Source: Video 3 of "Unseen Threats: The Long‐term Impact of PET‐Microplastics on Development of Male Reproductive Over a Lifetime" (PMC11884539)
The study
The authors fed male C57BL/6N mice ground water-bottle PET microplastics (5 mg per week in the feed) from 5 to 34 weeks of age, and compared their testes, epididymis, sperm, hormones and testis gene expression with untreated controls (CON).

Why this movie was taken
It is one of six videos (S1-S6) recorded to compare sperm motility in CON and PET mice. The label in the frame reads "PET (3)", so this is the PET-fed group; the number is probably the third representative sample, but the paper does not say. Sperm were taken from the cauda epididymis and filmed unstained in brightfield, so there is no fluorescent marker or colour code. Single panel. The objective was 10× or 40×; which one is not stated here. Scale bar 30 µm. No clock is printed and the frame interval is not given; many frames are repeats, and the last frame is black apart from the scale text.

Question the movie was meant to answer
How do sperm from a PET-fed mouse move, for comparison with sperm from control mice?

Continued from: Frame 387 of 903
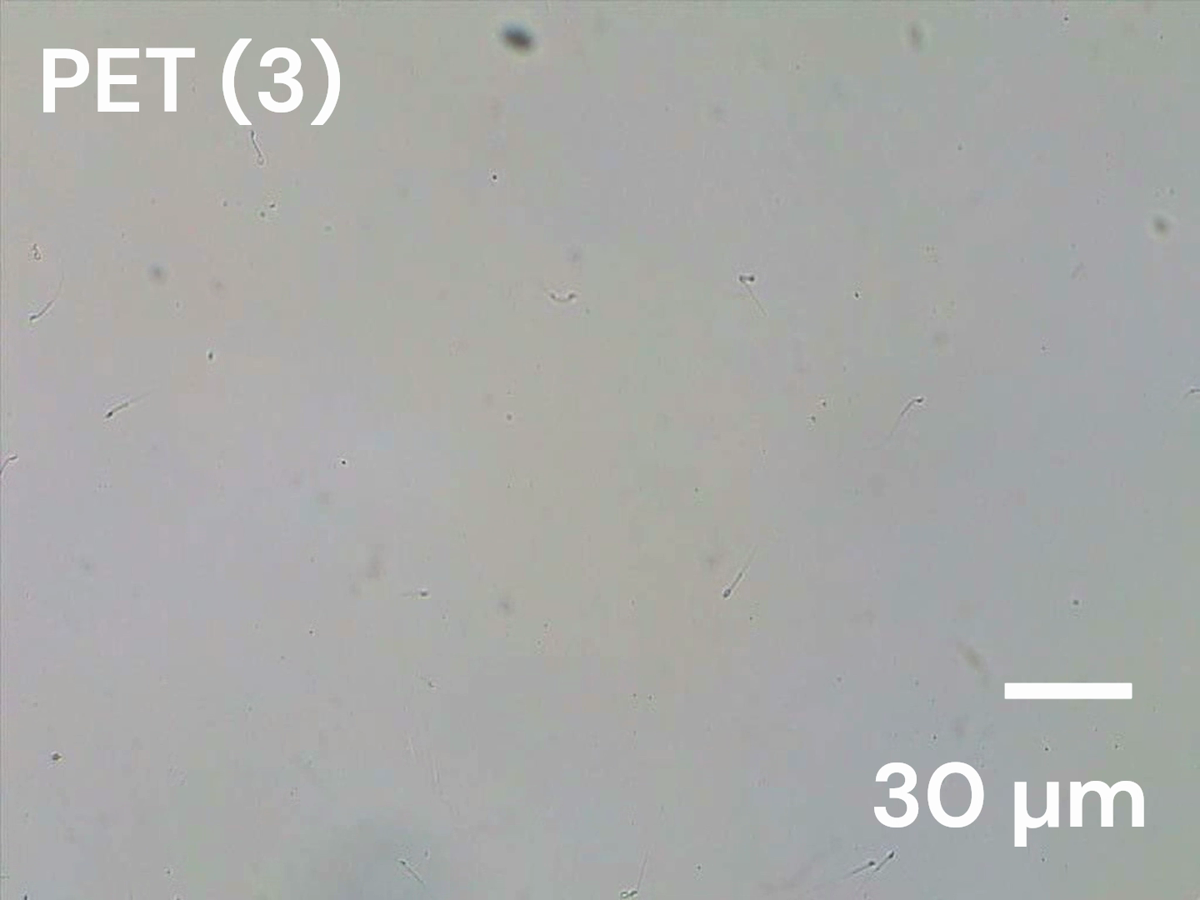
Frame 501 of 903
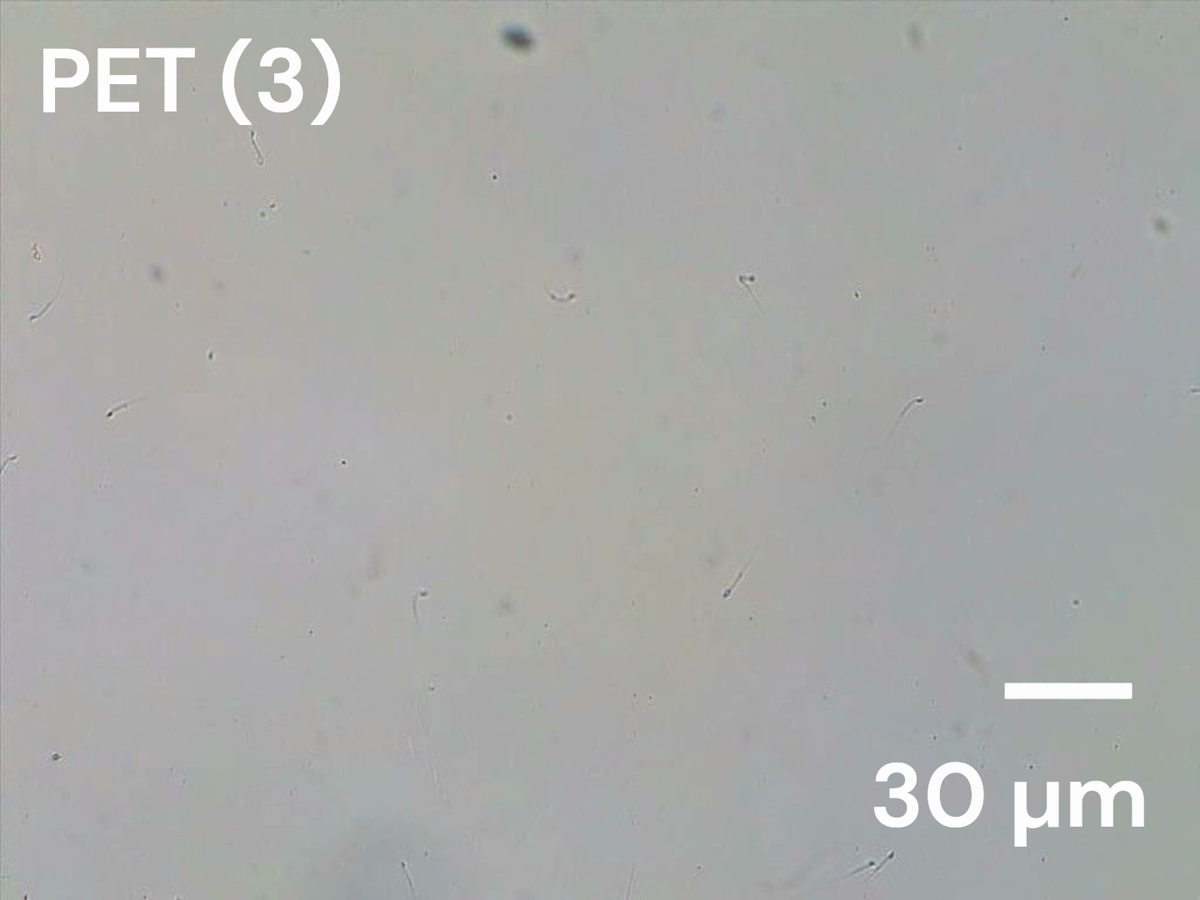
The tethered sperm still has a working motor. Its flagellum goes repeatedly from hook to sideways, drops almost out of view and returns hanging straight down, all around the same fixed head, and this range of shapes continues through the later part of the interval. The tail keeps mainly to the left and below, so the asymmetry or restraint persists, with no sign that the beat is failing.

The small cell just below carries its tail from the upper left, through straight left, to the lower left, about a quarter turn in the same counterclockwise sense. It is well into a second circle, which fits sustained beating with the head held at one point.

At the bottom edge, the sharply bent sperm's head slips out of the field, its shape still locked, as expected of a passive cell in flow. Its neighbour's tail swings slowly downward around a fixed head, always the same way and without bending, which favours flow turning a stuck cell over beating. The right-edge flagellum stays in its arched resting pose.

The arched creeper's head stays put, as do most other cells, and no progressive swimmer appears. The flagellar activity still visible therefore produces no travel.

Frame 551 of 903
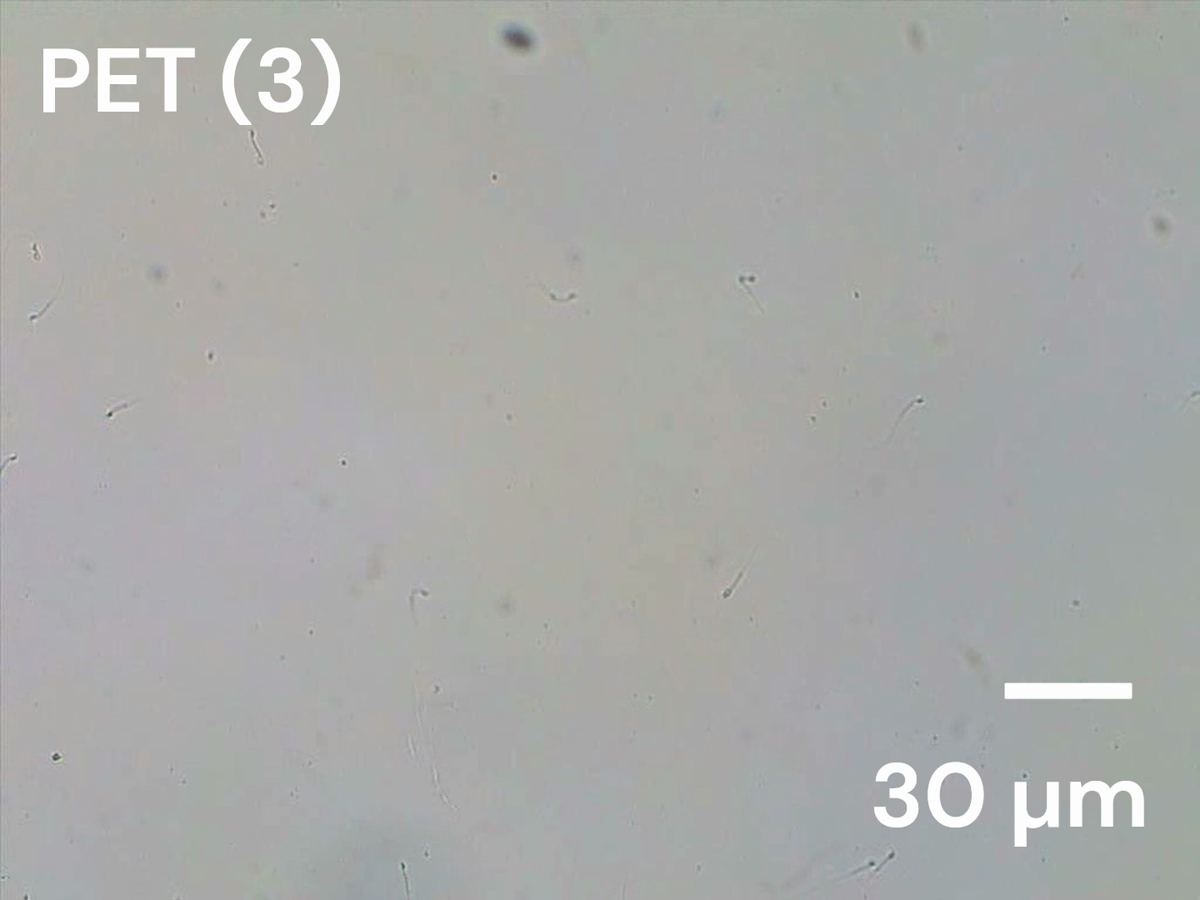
The tethered sperm's axoneme is still beating through a wide range. Its flagellum goes from the hook to lying sideways, nearly disappears so that little but the head shows, hangs down, and returns as a hook, several times over while the head holds its position. The tail still appears mainly to the left and below, with an occasional slight slant past vertical, so the asymmetry or restraint continues.

The small cell just below carries its tail from the lower left to straight down. The head shifts slightly to the right as the tail comes round, as expected if the cell pivots about a point near one end of its head; this is the same counterclockwise spin continuing.

At the right edge, the arched flagellum that has been there from the start flattens briefly and recovers, a smaller movement than its earlier reversals. The stuck bottom-edge sperm has swung until its tail points nearly straight down. The arched creeper's head and the central straight cell stay put, and no progressive swimmer appears.

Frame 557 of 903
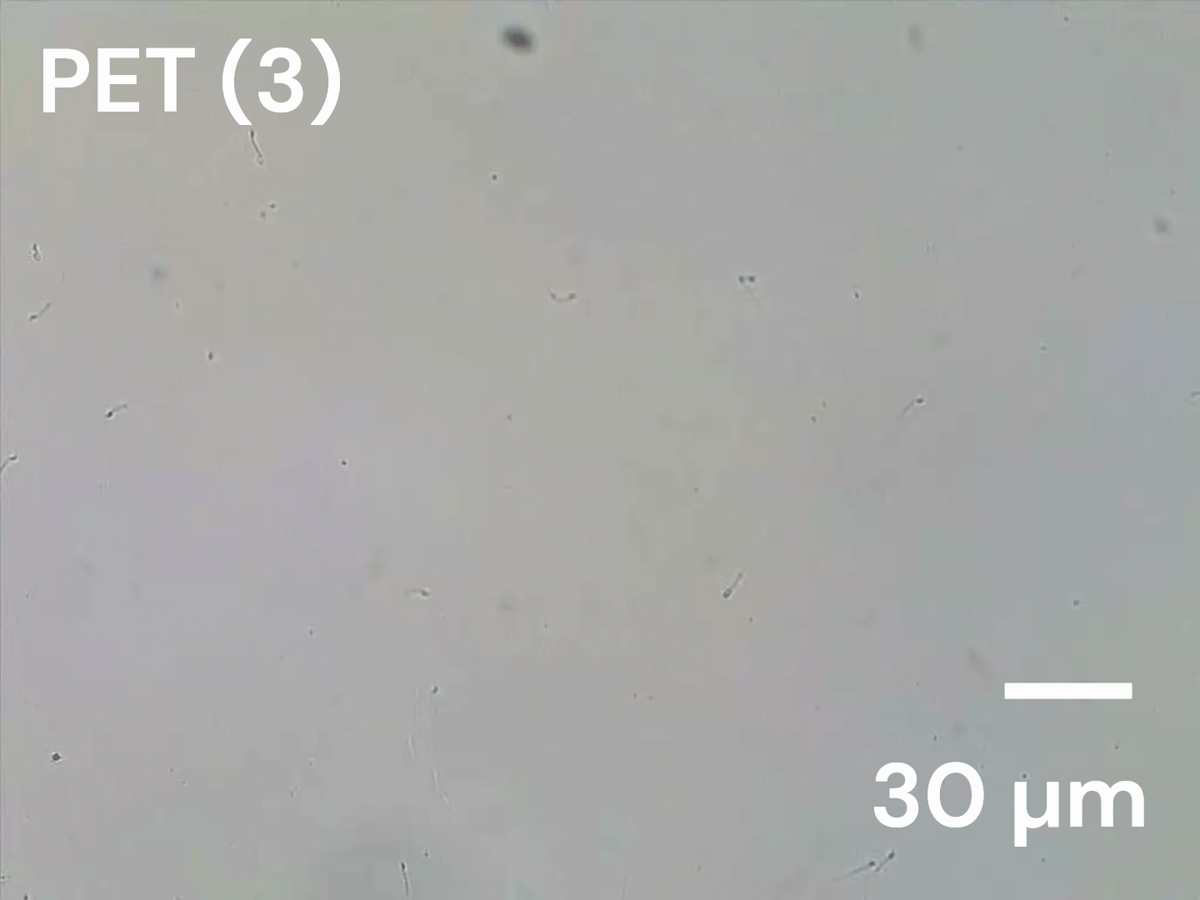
The sperm make no clear progress over this short interval, and most appear to be at rest or attached. The heads of the central straight cell, the arched creeper and the sperm at the right all hold their positions. Their tails look shorter, but they fade together across the field, so this is lost image detail rather than coordinated bending.

The tethered sperm has probably moved to another phase of its beat. Its hook pointed downward before, and what remains visible now lies more sideways to the left of the same fixed head. Because its thin distal flagellum may simply have faded too, this adds only weak support for continued dynein activity.

The small cell just below still points its short visible tail downward, as its slow spin would have it. No progressive swimmer appears, and stillness over so few frames cannot tell dead cells from quiescent ones.

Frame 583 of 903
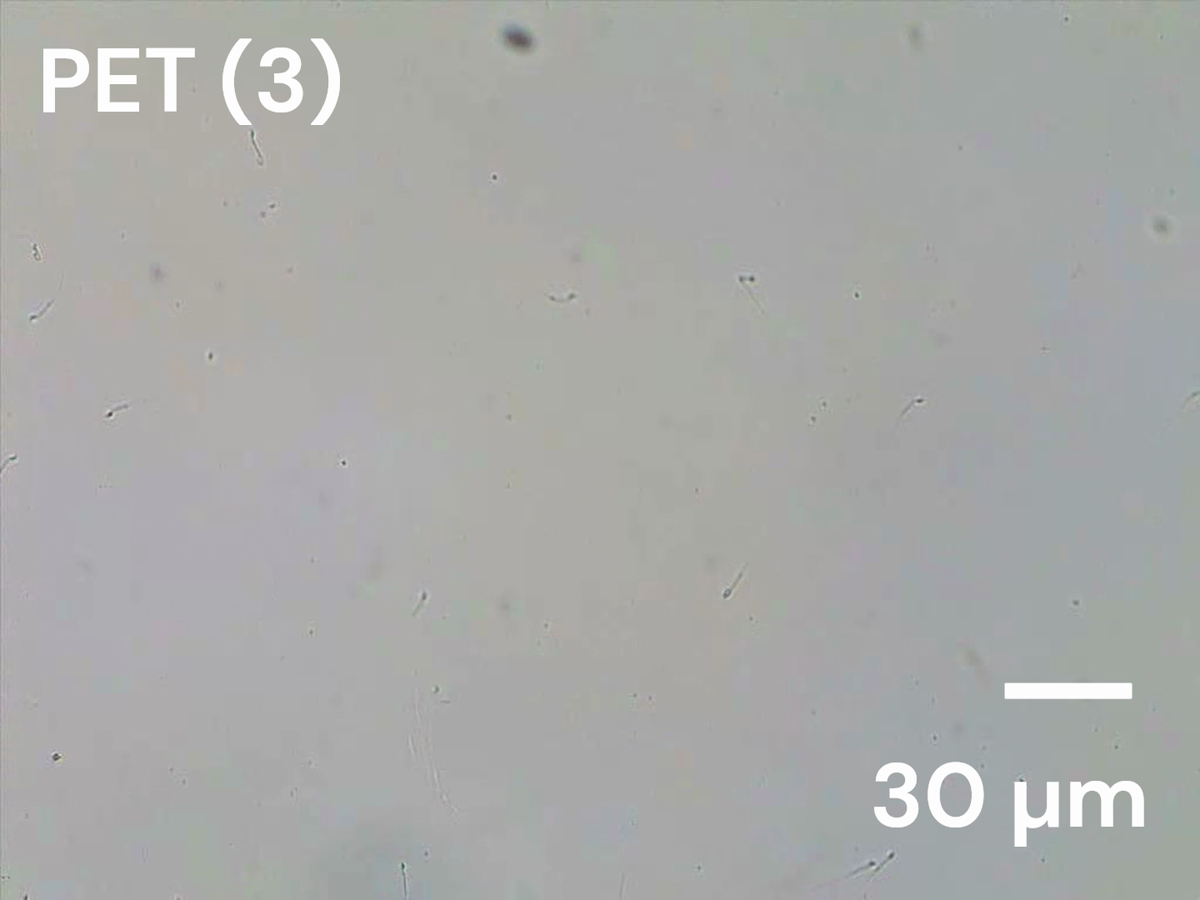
The tethered sperm's axoneme is clearly still beating, which resolves the doubt left by the previous faded view. Its flagellum swings from lying sideways to the left down toward the lower left, and keeps changing angle around an almost fixed head. This is dynein-driven bending with its thrust lost at the attachment, and the tail still keeps mainly to the left and below.

The small cell just below has carried its tail on from straight down to the lower right and right. This is the next step of the same counterclockwise rotation, so it is still spinning about its attachment under its own power.

The arched sperm at the right, the central straight cell and the arched creeper hold their heads and orientations; their tails lengthen only because detail returns across the field. The stuck bottom-edge sperm keeps turning slowly downward without bending. No progressive swimmer appears, so visible motor activity remains confined to movement in place.

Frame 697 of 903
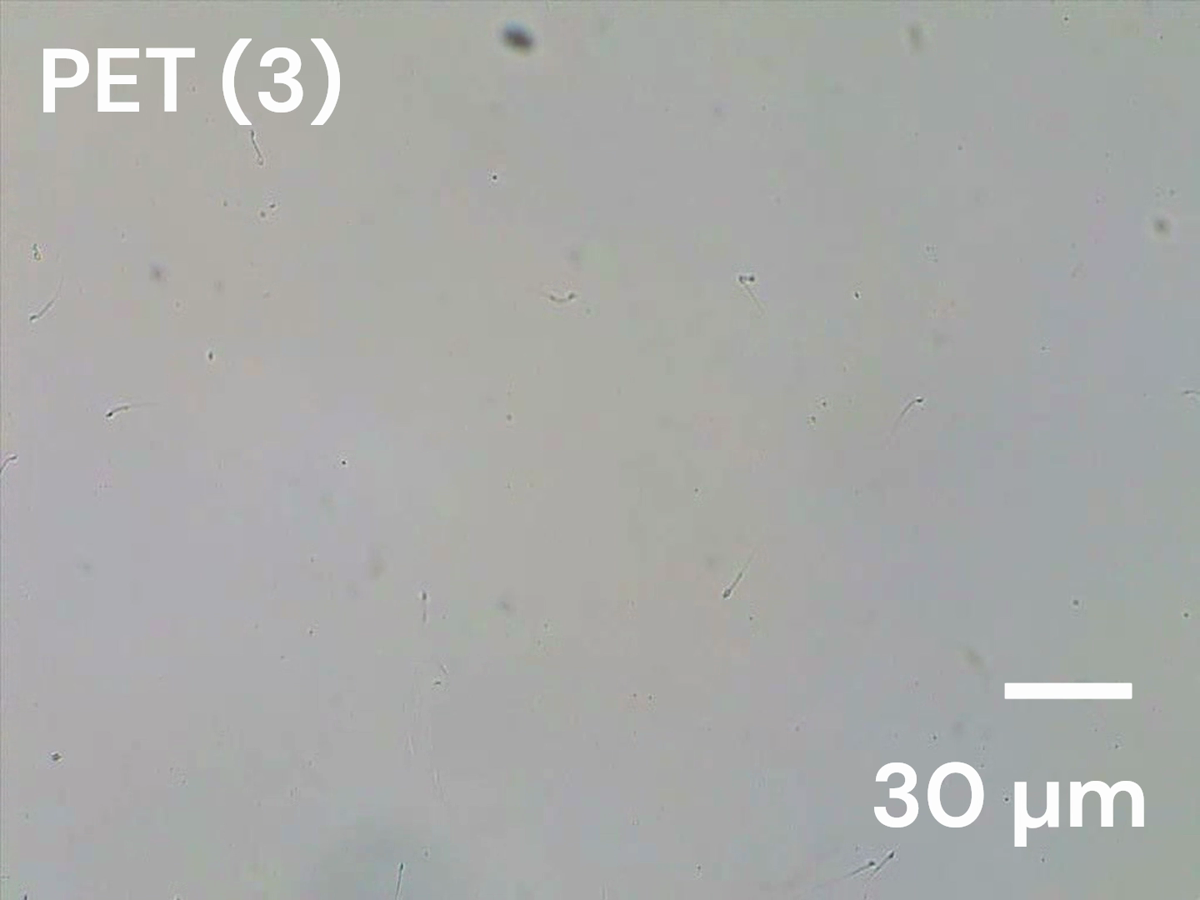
The tethered sperm's axoneme still bends without moving the cell. Its flagellum passes repeatedly through lower-left slants, hooks, short outlines and straight-down poses from the same head, and now and then slants slightly past vertical to the right. Its swing is therefore strongly biased to one side but not confined to it, and the cause of that bias remains open.

The small cell just below turns its tail from the right, through the upper right, to nearly upright, passing the end of its second full turn about one point. So long a rotation in one sense is hard to explain except by continued beating of a head-tethered cell.

The cell at the right edge again throws its arched flagellum into a reversed, S-shaped bend, near frame 687, then flattens. Passive tilting would not make a double curve, so this is a third flagellum with a working axoneme.

The stuck bottom-edge sperm swings through vertical about its fixed head, still rigid and still turning the same way, as a vane would in the flow. By contrast, the arched sperm at the right and the central straight cell keep their heads and curvature throughout: their poses are held, whether the cells are dead or quiescent. No progressive swimmer appears.

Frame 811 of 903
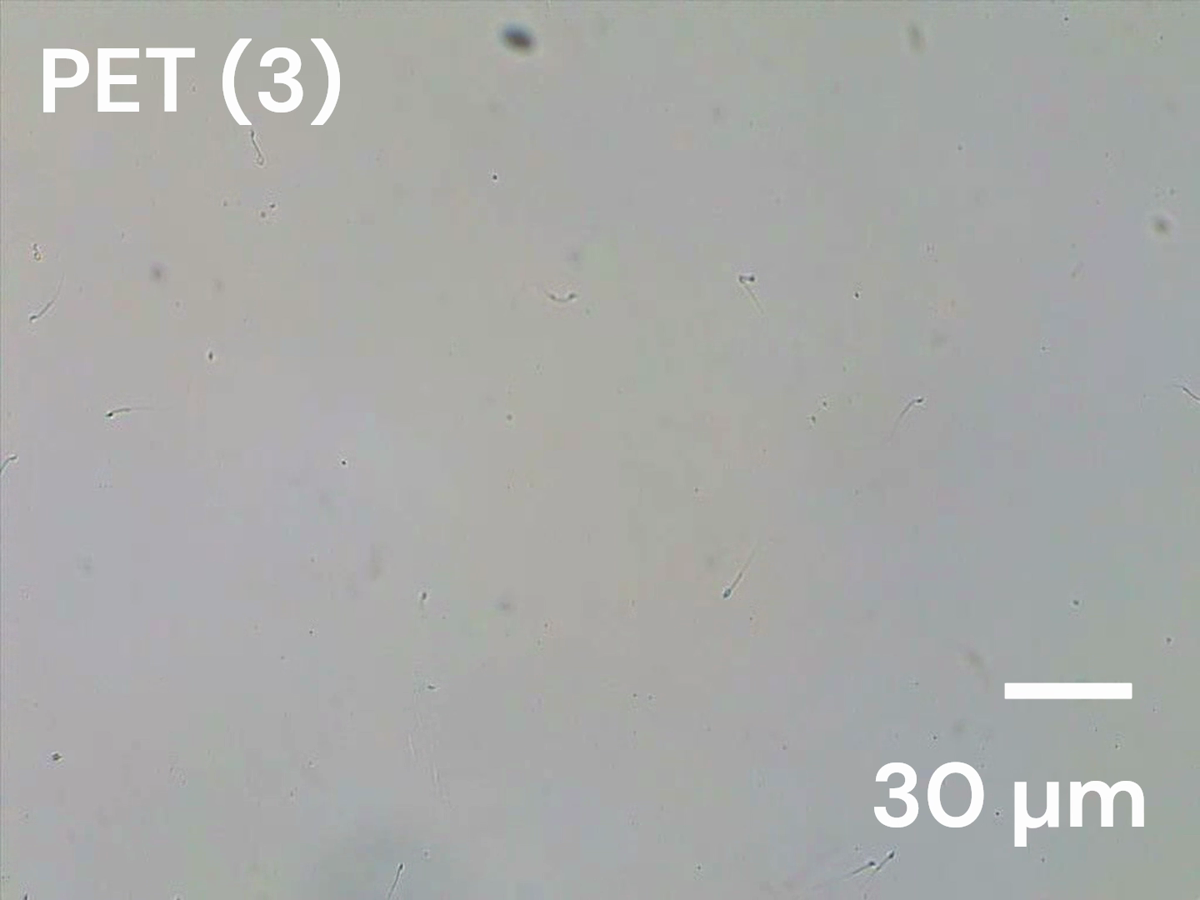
The tethered sperm's axoneme completes several more bending cycles without moving the cell. From hanging down, its flagellum hooks, lies sideways, tips out of focus and comes back hanging down or slanting to the lower left, much as in earlier notes. The repeated order of shapes suggests a rhythmic dynein-driven beat rather than random jostling. Its true frequency cannot be taken from the movie, because the frame interval is unknown and sparse sampling of a fast beat can mimic a slow one.

The small cell just below carries its tail from upright, through the upper left and straight left, to the lower left, nearly half a turn further round. Its spin remains counterclockwise and much slower than the flicking of the flagellum that drives it.

Near the end, the right-edge sperm reverses its arch into an S-shaped bend again, another episode of active bending.

The stuck bottom-edge sperm turns slowly past vertical toward the lower left, the direction in which loose cells drifted, and the arched creeper's tail sinks a few degrees about its fixed head; neither changes shape much, so flow is the likelier cause. The arched sperm and central straight cell hold still, and no progressive swimmer appears.

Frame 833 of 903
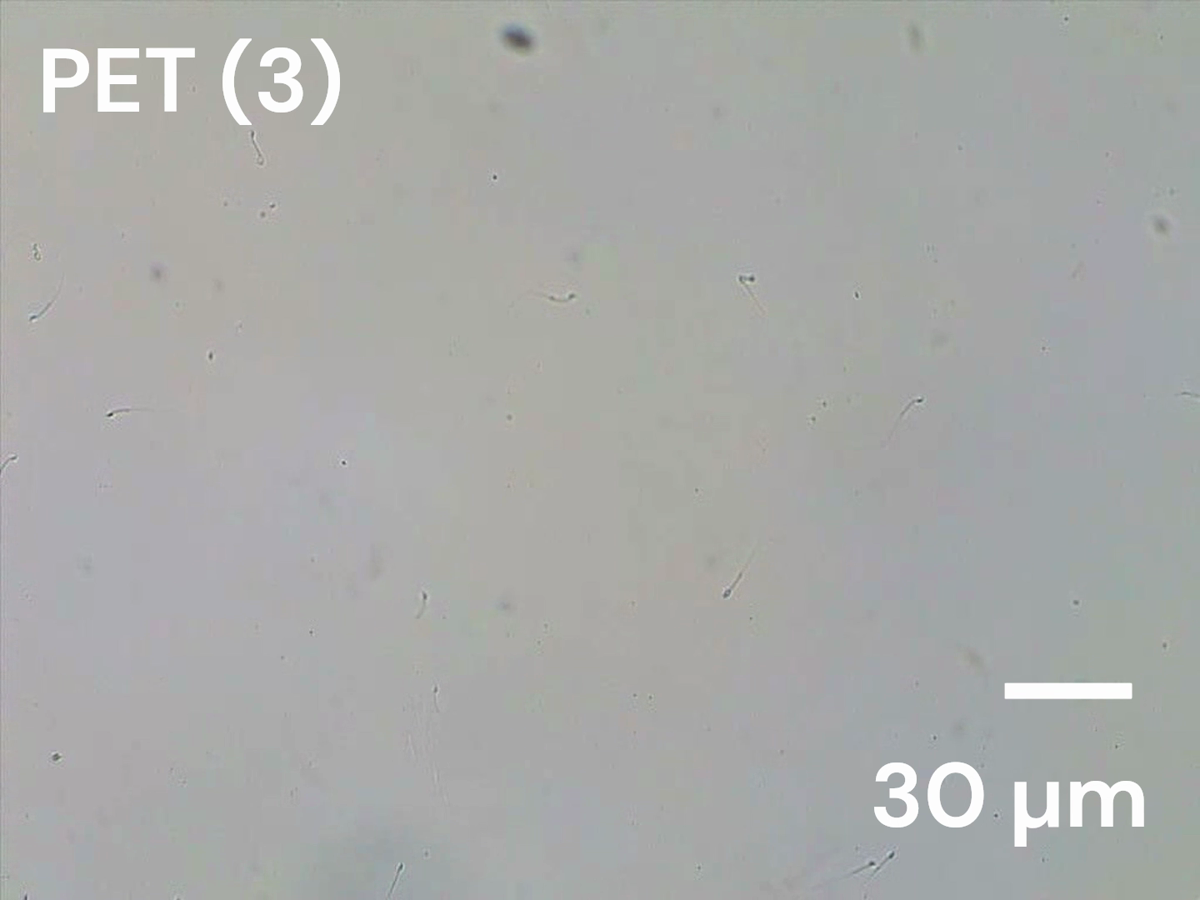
The small cell below the tethered sperm shows its working axoneme clearly. Within its continuing counterclockwise spin its flagellum also bends, alternating between a hook arching over to the left and a tail reaching to the lower left or straight down, with its head shifting only slightly. The fast flicking and slow turning together fit a beating, head-tethered sperm, and resting cells nearby do not turn with it.

The tethered sperm is also still active. Its flagellum now swings over a smaller range, between straight down and the lower left, and no longer reaches fully sideways here.

The right-edge sperm holds its S-shaped bend for much of the interval, then flattens to nearly horizontal as it recovers. A double curve followed by recovery is a bend made by the flagellum itself and not one-way drift. The arched sperm and the central straight cell hold still, as does the arched creeper's head, and no progressive swimmer appears.

